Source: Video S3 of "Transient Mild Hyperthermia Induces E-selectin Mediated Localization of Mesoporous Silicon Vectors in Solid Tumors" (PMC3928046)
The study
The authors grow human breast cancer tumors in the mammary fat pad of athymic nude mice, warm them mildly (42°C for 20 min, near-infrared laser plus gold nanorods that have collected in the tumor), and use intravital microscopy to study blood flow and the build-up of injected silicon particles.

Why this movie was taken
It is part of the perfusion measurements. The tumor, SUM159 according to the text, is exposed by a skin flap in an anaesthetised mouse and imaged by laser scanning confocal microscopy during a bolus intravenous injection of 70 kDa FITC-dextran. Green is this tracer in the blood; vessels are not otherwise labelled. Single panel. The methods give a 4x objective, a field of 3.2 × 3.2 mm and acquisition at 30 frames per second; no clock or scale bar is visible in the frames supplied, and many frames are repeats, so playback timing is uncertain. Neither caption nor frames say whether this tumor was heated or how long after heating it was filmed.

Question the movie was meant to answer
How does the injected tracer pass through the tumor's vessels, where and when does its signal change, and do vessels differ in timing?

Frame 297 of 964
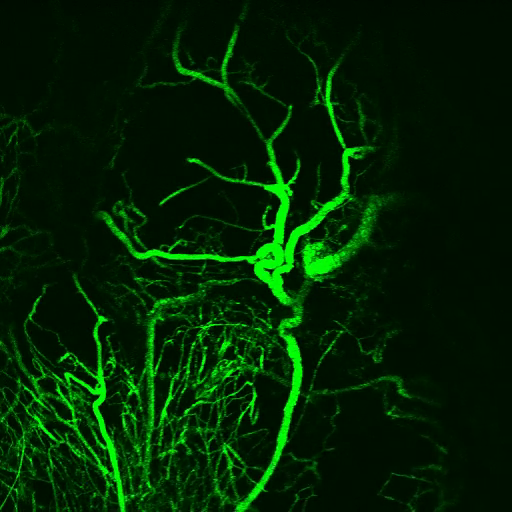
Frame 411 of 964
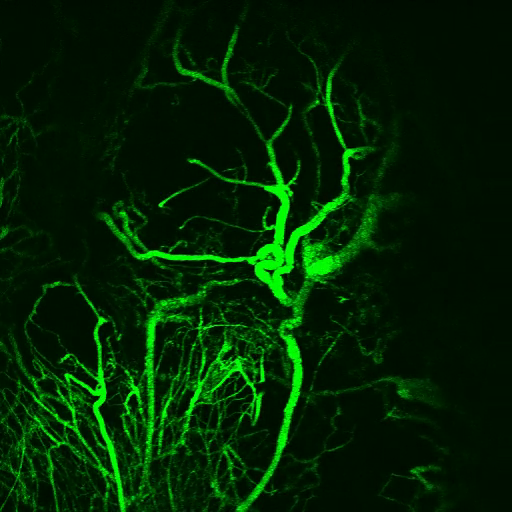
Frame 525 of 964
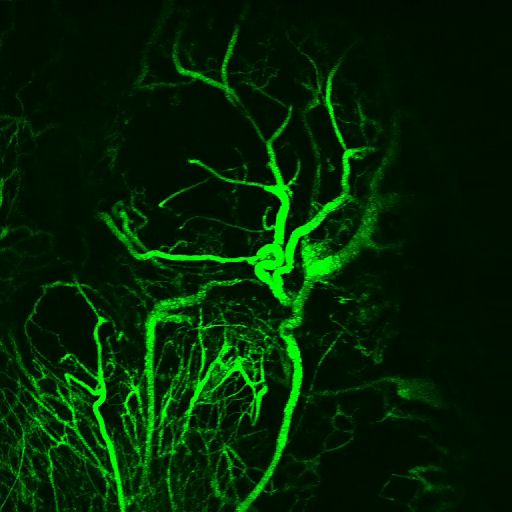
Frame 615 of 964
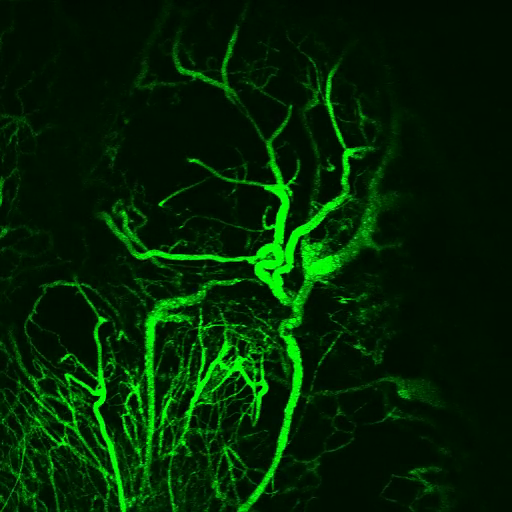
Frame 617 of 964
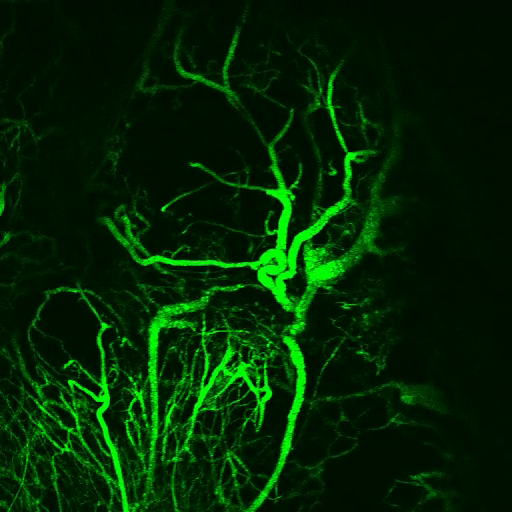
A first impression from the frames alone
One vessel is perfused about 40 times more slowly than the artery it crosses. Seen: label extends one way along the arc, passes the straight vessel's tip and moves down the far limb, whose lower part brightens up to about frames 755-833. The notes give about 0.54 mm in about 360 frames, against 1.2 mm in about 20 frames in the straight vessel. Established: dextran diffusion is far too slow to cover this distance in seconds, so plasma must be moving. Inference: the arc may link points of nearly equal pressure, have high resistance, or carry mostly plasma with few red cells. Such nearly stagnant but open vessels would be counted as perfused in an end-point image, yet deliver particles and oxygen poorly, which matters for this study.

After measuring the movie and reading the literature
A slow-filling side loop in a tumor
In the one breast tumor filmed, one small looping vessel filled with injected dye about 30 to 40 times more slowly than the artery it crosses, which fits an ordinary slow vein-side channel and does not show that it is nearly stagnant or lacks red cells.

What could not be tested comes first: this is one loop, in one tumor, after one injection. There is no red-cell label, depth stack, pressure reading or treatment record, and none of the four other movies contains a dye front.

The dye fills two bright arteries, then the capillary bed, then the large veins. One thin loop at the left edge lags behind. It rises from the left bed, arches over the tip of the left artery and descends to a Y-shaped junction.

The observation holds in this one loop. A kymograph shows one front crossing 1.02 mm between about frames 161 and 702, at 0.31 pixel per frame. Raw and registered frames and three thresholds agree (0.27-0.33), and the frames before the tissue jolt give 0.33-0.35. The artery fills 1.5 mm in 22-24 frames, a ratio of 30-40. At 30 frames per second, which is stated but not certified, that is about 58 um/s against 2 mm/s.

The interpretation needs trimming. Plasma must be flowing, but the reason is magnitude, not curve shape: the front slows as it advances, and a square-root law fits nearly as well as a line, yet would require a diffusivity hundreds of times that of dextran. The slowing exceeds what the apparent widening predicts, so overlapping vessels or changing flow are not excluded. A long narrow path with a small pressure drop is plausible: the loop is fed from the early side and ends at a junction whose other arm filled first. That is inference.

'Nearly stagnant' goes too far. The comparator is an artery, and the loop's rough shear rate (13-20 per second) lies in the low part of the range plotted for untreated tumor, though blurred widths make this approximate. One other short segment fills as slowly (0.19-0.22 px/frame) and a second is doubtful. Few red cells cannot be judged, because the moving-texture test failed its background control. Poor oxygen or particle delivery is untested.

The paper reports vessel-to-vessel delay as its perfusion measure, and Figure 4B includes a vessel dark until 15-16 s. It does not single out this loop. Figure S3 scores vascularity by end-point tracer area, so the reader's caution that such vessels count as fully perfused is fair. The nearest paper, PMC8426228, already derives supply-time maps and velocity from arrival gradients in other tumors. What remains new is one well-resolved slow loop.

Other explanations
1. Two or more vessels at different depths lighting in sequence (reader's refuter): ~10%. For: brightness varies along the arc, the last limb brightens abruptly, uneven speed. Against: monotonic front (rho 0.999-1.000 at half-plateau; 0.93-0.95 at 25%, where an overlapping early faint signal near rows 120-160 intrudes). No depth stack, so not excluded.
2. Dextran diffusion: <1%. A square-root law fits almost as well as a straight line before the jolt (rms 6.6 vs 6.0 px), so curve shape does not exclude it; magnitude does: it would need ~27,000 um2/s against ~60 (established order of magnitude) for 70 kDa dextran.
3. Mostly plasma, few red cells: ~10%, can coexist with the best explanation. No red-cell label. Texture in the mid-arc moved forward in 11 of 11 windows, but two dark control paths gave equal correlations with mixed sign: inconclusive both ways.
4. Slowed by heating, surgery or flap: ~5%, cannot be tested.
5. Artefact of registration, jolt or threshold: <2%; raw frames and pre-jolt data give the same speed.

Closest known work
Nearest: PMC8426228 (opened passages). First-pass imaging in tumor xenografts, per-pixel blood supply time, velocity from arrival gradients along a venule (1.9 um/ms). Same measurement and idea; different tumors, and its example vessel is ~30 times faster. Left as new: only one measured slow arc in a SUM159 tumor.
PMC3928046 (opened): delayed venous ROIs; no along-vessel speed.
PMC5363551 (opened passages): supply-time distributions and plasma velocities in tumor arterioles and venules.
PMC3489843 (opened passages): supply-time maps in melanoma xenografts.
PMC4927593 (opened passages): hyperthermia and intravital perfusion in breast tumor; no comparable slow front in those passages.
Searches were few and abstract-only; absence of a closer paper is not shown.

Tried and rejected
- My earlier claim that the front does not slow like a square root: withdrawn. It does decelerate (power ~0.70) and line and square-root fits are nearly equal; diffusion is rejected on magnitude only.
- My earlier 'two other segments equally slow': narrowed to one clear, one doubtful.
- A third candidate path, segment C, intended as another slow vessel, followed fast arterial branches (6 px/frame) instead; not used.
- Post-front texture as proof of continuing flow or red cells: failed background control.
- Slowing of the arc after the jolt (texture 0.3 to 0.15-0.2 px/frame): same weakness, not claimed.
- Other movies as replicates: no bolus front in S1, S2, S4, S5.

